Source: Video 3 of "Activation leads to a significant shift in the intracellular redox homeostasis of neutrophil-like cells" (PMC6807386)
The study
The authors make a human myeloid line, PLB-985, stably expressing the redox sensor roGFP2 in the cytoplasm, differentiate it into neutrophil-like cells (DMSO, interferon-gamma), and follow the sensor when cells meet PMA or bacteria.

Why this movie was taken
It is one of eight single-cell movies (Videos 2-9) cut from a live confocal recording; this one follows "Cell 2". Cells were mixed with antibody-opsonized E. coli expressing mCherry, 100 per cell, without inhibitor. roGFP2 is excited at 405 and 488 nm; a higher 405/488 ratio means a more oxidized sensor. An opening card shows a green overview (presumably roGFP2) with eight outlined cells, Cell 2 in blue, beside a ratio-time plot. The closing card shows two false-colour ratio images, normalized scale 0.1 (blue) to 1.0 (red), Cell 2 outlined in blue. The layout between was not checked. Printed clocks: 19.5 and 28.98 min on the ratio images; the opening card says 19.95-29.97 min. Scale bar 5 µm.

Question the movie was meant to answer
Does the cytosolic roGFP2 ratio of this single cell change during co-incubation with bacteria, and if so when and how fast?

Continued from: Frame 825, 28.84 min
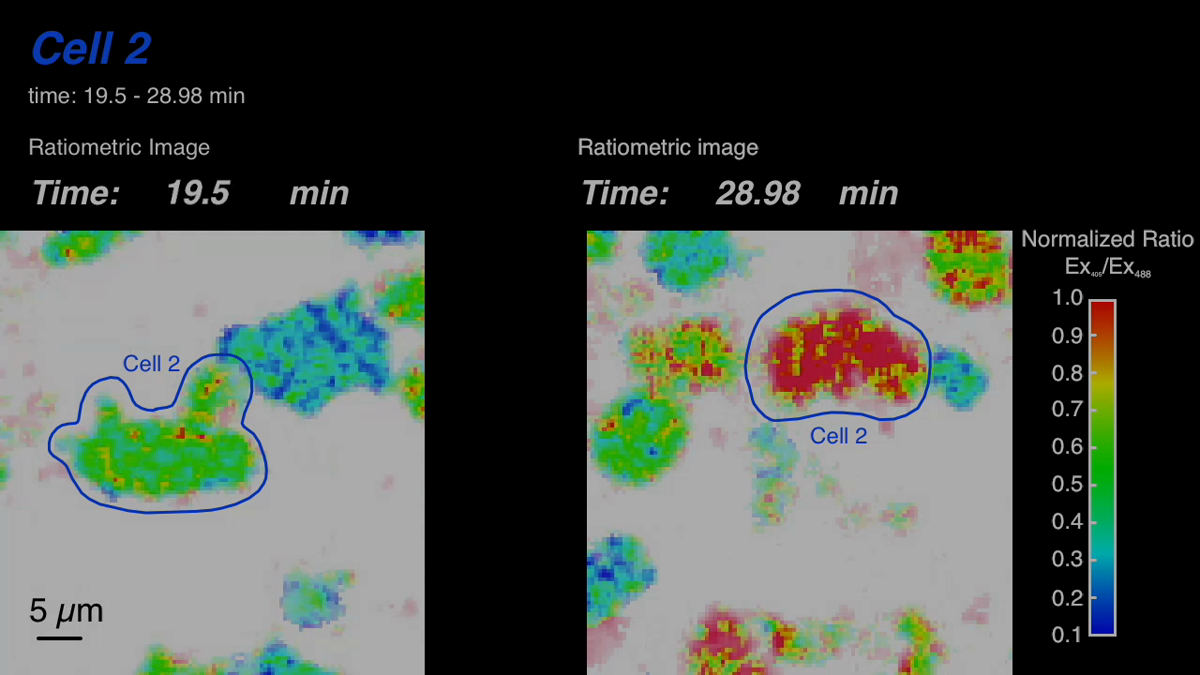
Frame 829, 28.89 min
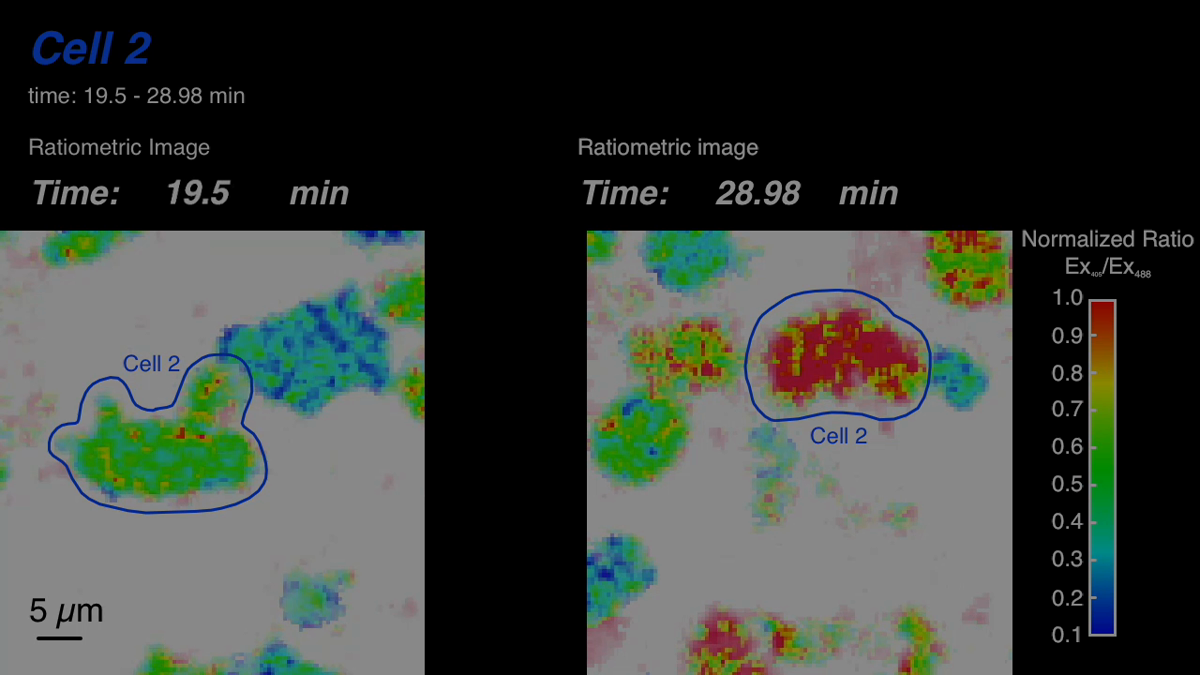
Cell 2 has not changed: both held states, 19.5 and 28.98 min, only darken further as the picture fades out. Its outline and ratio pattern stay the same, so this interval shows neither further oxidation nor recovery.

One alternative to oxidation remains to be weighed. In neutrophils, NADPH oxidase moves electrons out of the cytosol and leaves protons behind, which proton channels must then export, so an active burst can shift cytosolic pH. In other work, the ratio of roGFP2 is largely insensitive to pH over the physiological range, even though its brightness is not. A pH change is therefore unlikely to account for Cell 2's shift from around 0.5 to mostly the top of the scale, and disulfide formation in the sensor remains the better reading. This movie does not measure pH, however, and it does not show which oxidant was responsible.

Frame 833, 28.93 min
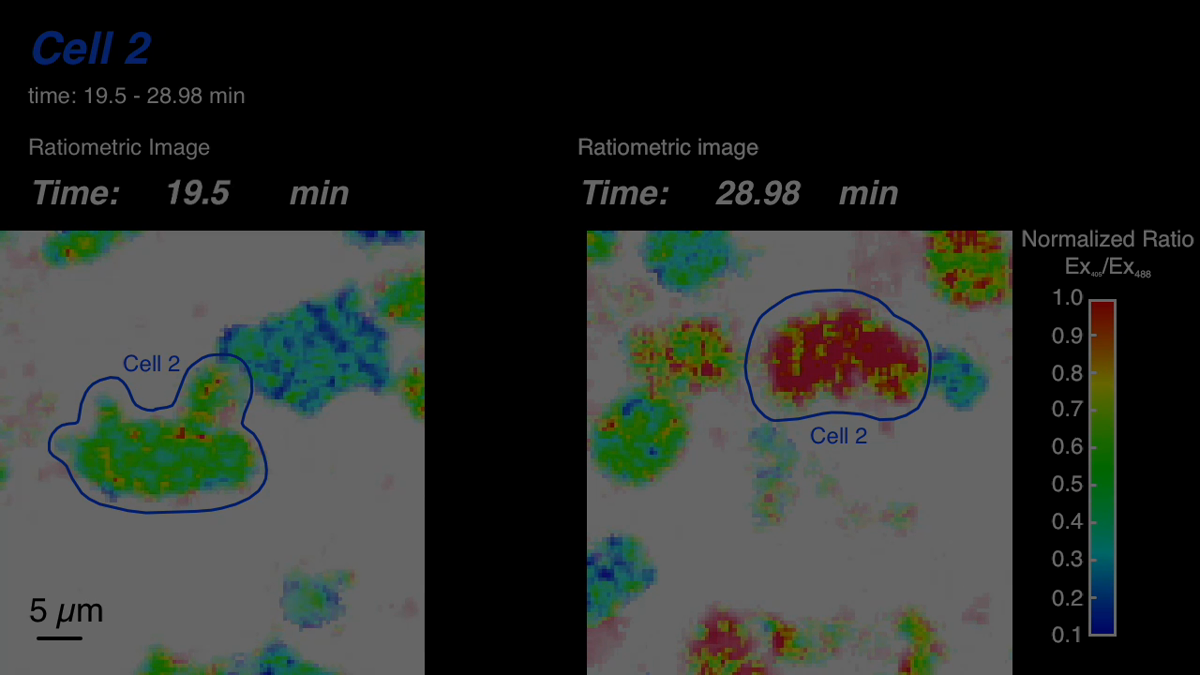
Cell 2 has not changed: the 19.5 and 28.98 min states are still held and only darken together, with the same ratio pattern inside each outline. This interval shows neither further oxidation nor recovery.

These two states give only the net change, from mostly about 0.55 to mostly the top of the scale, and not its time course. The live recording supplied that: no rise for the first 2 min, a climb to about 0.8, a pause of some 1.5 min, and a second climb toward the clipped maximum. The authors' plotted points have the same shape, so the steps are unlikely to be display noise. Reducing capacity may have held, been overtaken, and briefly caught up, or oxidant may have arrived in successive rounds, for example as separate phagosomes became active. A linear fit describes the average pace of roGFP2 oxidation without distinguishing these mechanisms.

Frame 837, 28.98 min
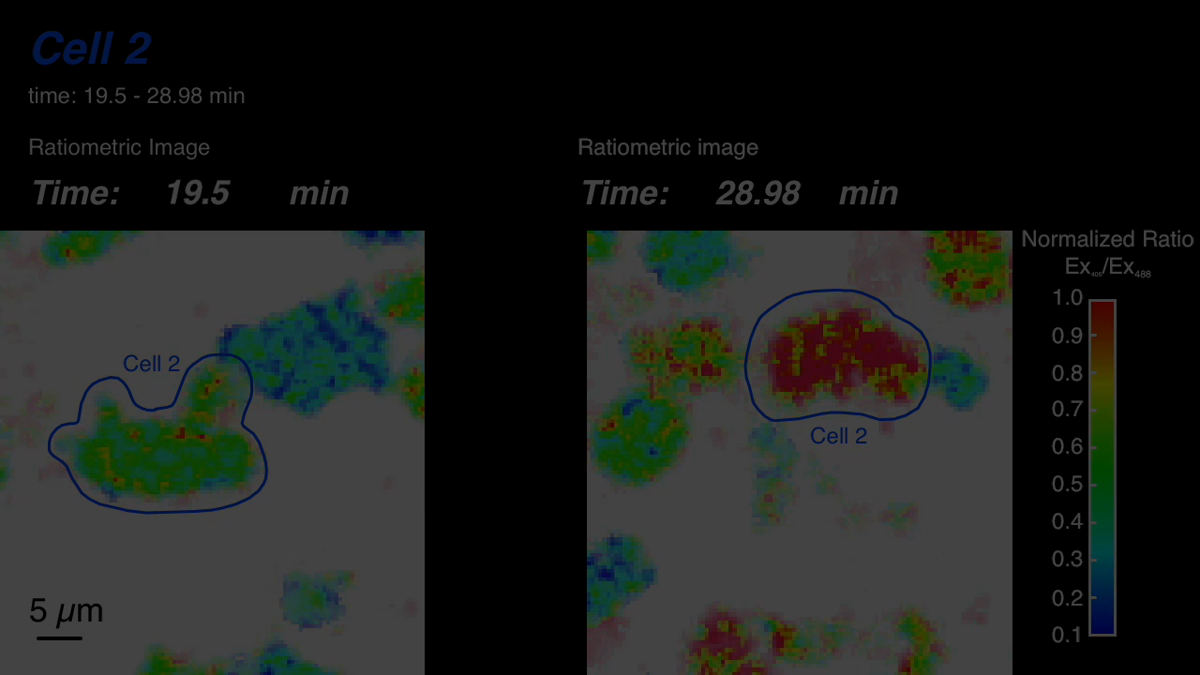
Cell 2 has not changed: both held states, 19.5 and 28.98 min, only darken further, with the same ratio pattern inside each outline, so no further oxidation or recovery can be read here.

The end state should not be taken to mean that Cell 2's thiol defences have collapsed. In other work, roGFP2 has a midpoint near -280 mV and goes from mostly reduced to mostly oxidised over roughly 60 mV. A small rise in glutathione disulfide can therefore push it close to its limit while most glutathione is still reduced, and direct oxidation by HOCl could do so with even less change in that pool. My earlier phrase "overwhelmed thiol defences" was therefore too strong. Cell 2's shift from about 0.5 to mostly the top of the scale shows strong sensor oxidation, but not how much reducing capacity remains.

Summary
Neutrophil-like cells bind opsonized bacteria through Fc receptors, and engulfment normally activates NADPH oxidase at the phagosome. Cytosolic roGFP2 reports whether the resulting oxidants outpace the cell's own glutathione- and NADPH-dependent reduction. By the printed clock, Cell 2 begins at 19.5 min as an elongated cell with a ratio near 0.55, already above its large neighbour (about 0.3) and above the 0.15-0.2 of most cells in the first minutes of the companion whole-field recording. The ratio stays flat until about 21.6 min, climbs to about 0.8 by 24.6 min, pauses until about 26.3 min, and rises again to about 0.9 by 27.3 min, with roughly half the cell at the top of the scale by 28.98 min. Oxidation spreads through the whole cytosol, as expected for a soluble sensor. Meanwhile the cell changes shape and keeps its sensor, while several neighbours stay near 0.3-0.5 and others also oxidise. mCherry spots travel with Cell 2, so bacteria are probably attached or engulfed, but uptake is not proven. A sudden 13 µm displacement at 21.6-21.8 min does not break the track.

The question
Yes: Cell 2's cytosolic roGFP2 becomes strongly oxidised during co-incubation, from about 0.55 to mostly the top of the scale. The average pace is about 0.047 per min, matching the authors' 0.046, but it is made of two climbs of about 0.07-0.08 per min with a pause between them; the authors' plotted points show the same steps, offset by one to two minutes from the printed clock. Clipping at 1.0 leaves the end value a minimum. "When" is answered in part: the visible rise starts near 21.6 min, but Cell 2 was already intermediate, so its first departure from the resting state lies before the clip, and the extrapolated 11 min is not a measured onset. The cause is not tested.

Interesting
1. A cell touching or nearly touching Cell 2 reads only about 0.3 at 28.98 min. Oxidant may stay largely within the responding cell, or this neighbour may be better buffered. I am confident of the contrast, not its cause. Adding low-dose H2O2, or mixing oxidase-deficient sensor cells with normal ones, would test this.

2. Some cells overlapping mCherry stay near 0.4-0.5, so bacterial association alone does not predict oxidation. Phagosome sealing or oxidase activation may decide. Moderate confidence, since one plane cannot separate attached from engulfed bacteria; z-stacks, outside-only bacterial staining and a phagosomal oxidant probe would help.

3. Cell 2's ratio rises in steps, and the first climb follows about a minute in which a clump of bacteria lay against it. Successive phagosomes might each deliver a round of oxidant. I am confident of the steps, but have low confidence in the cause, because engulfment is not seen. Timing each phagosome's closure with a phagosomal oxidant probe alongside the cytosolic ratio, with and without an oxidase inhibitor, would test it. Motility is a weaker lead: much of Cell 2's displacement is too fast for crawling and is probably passive.

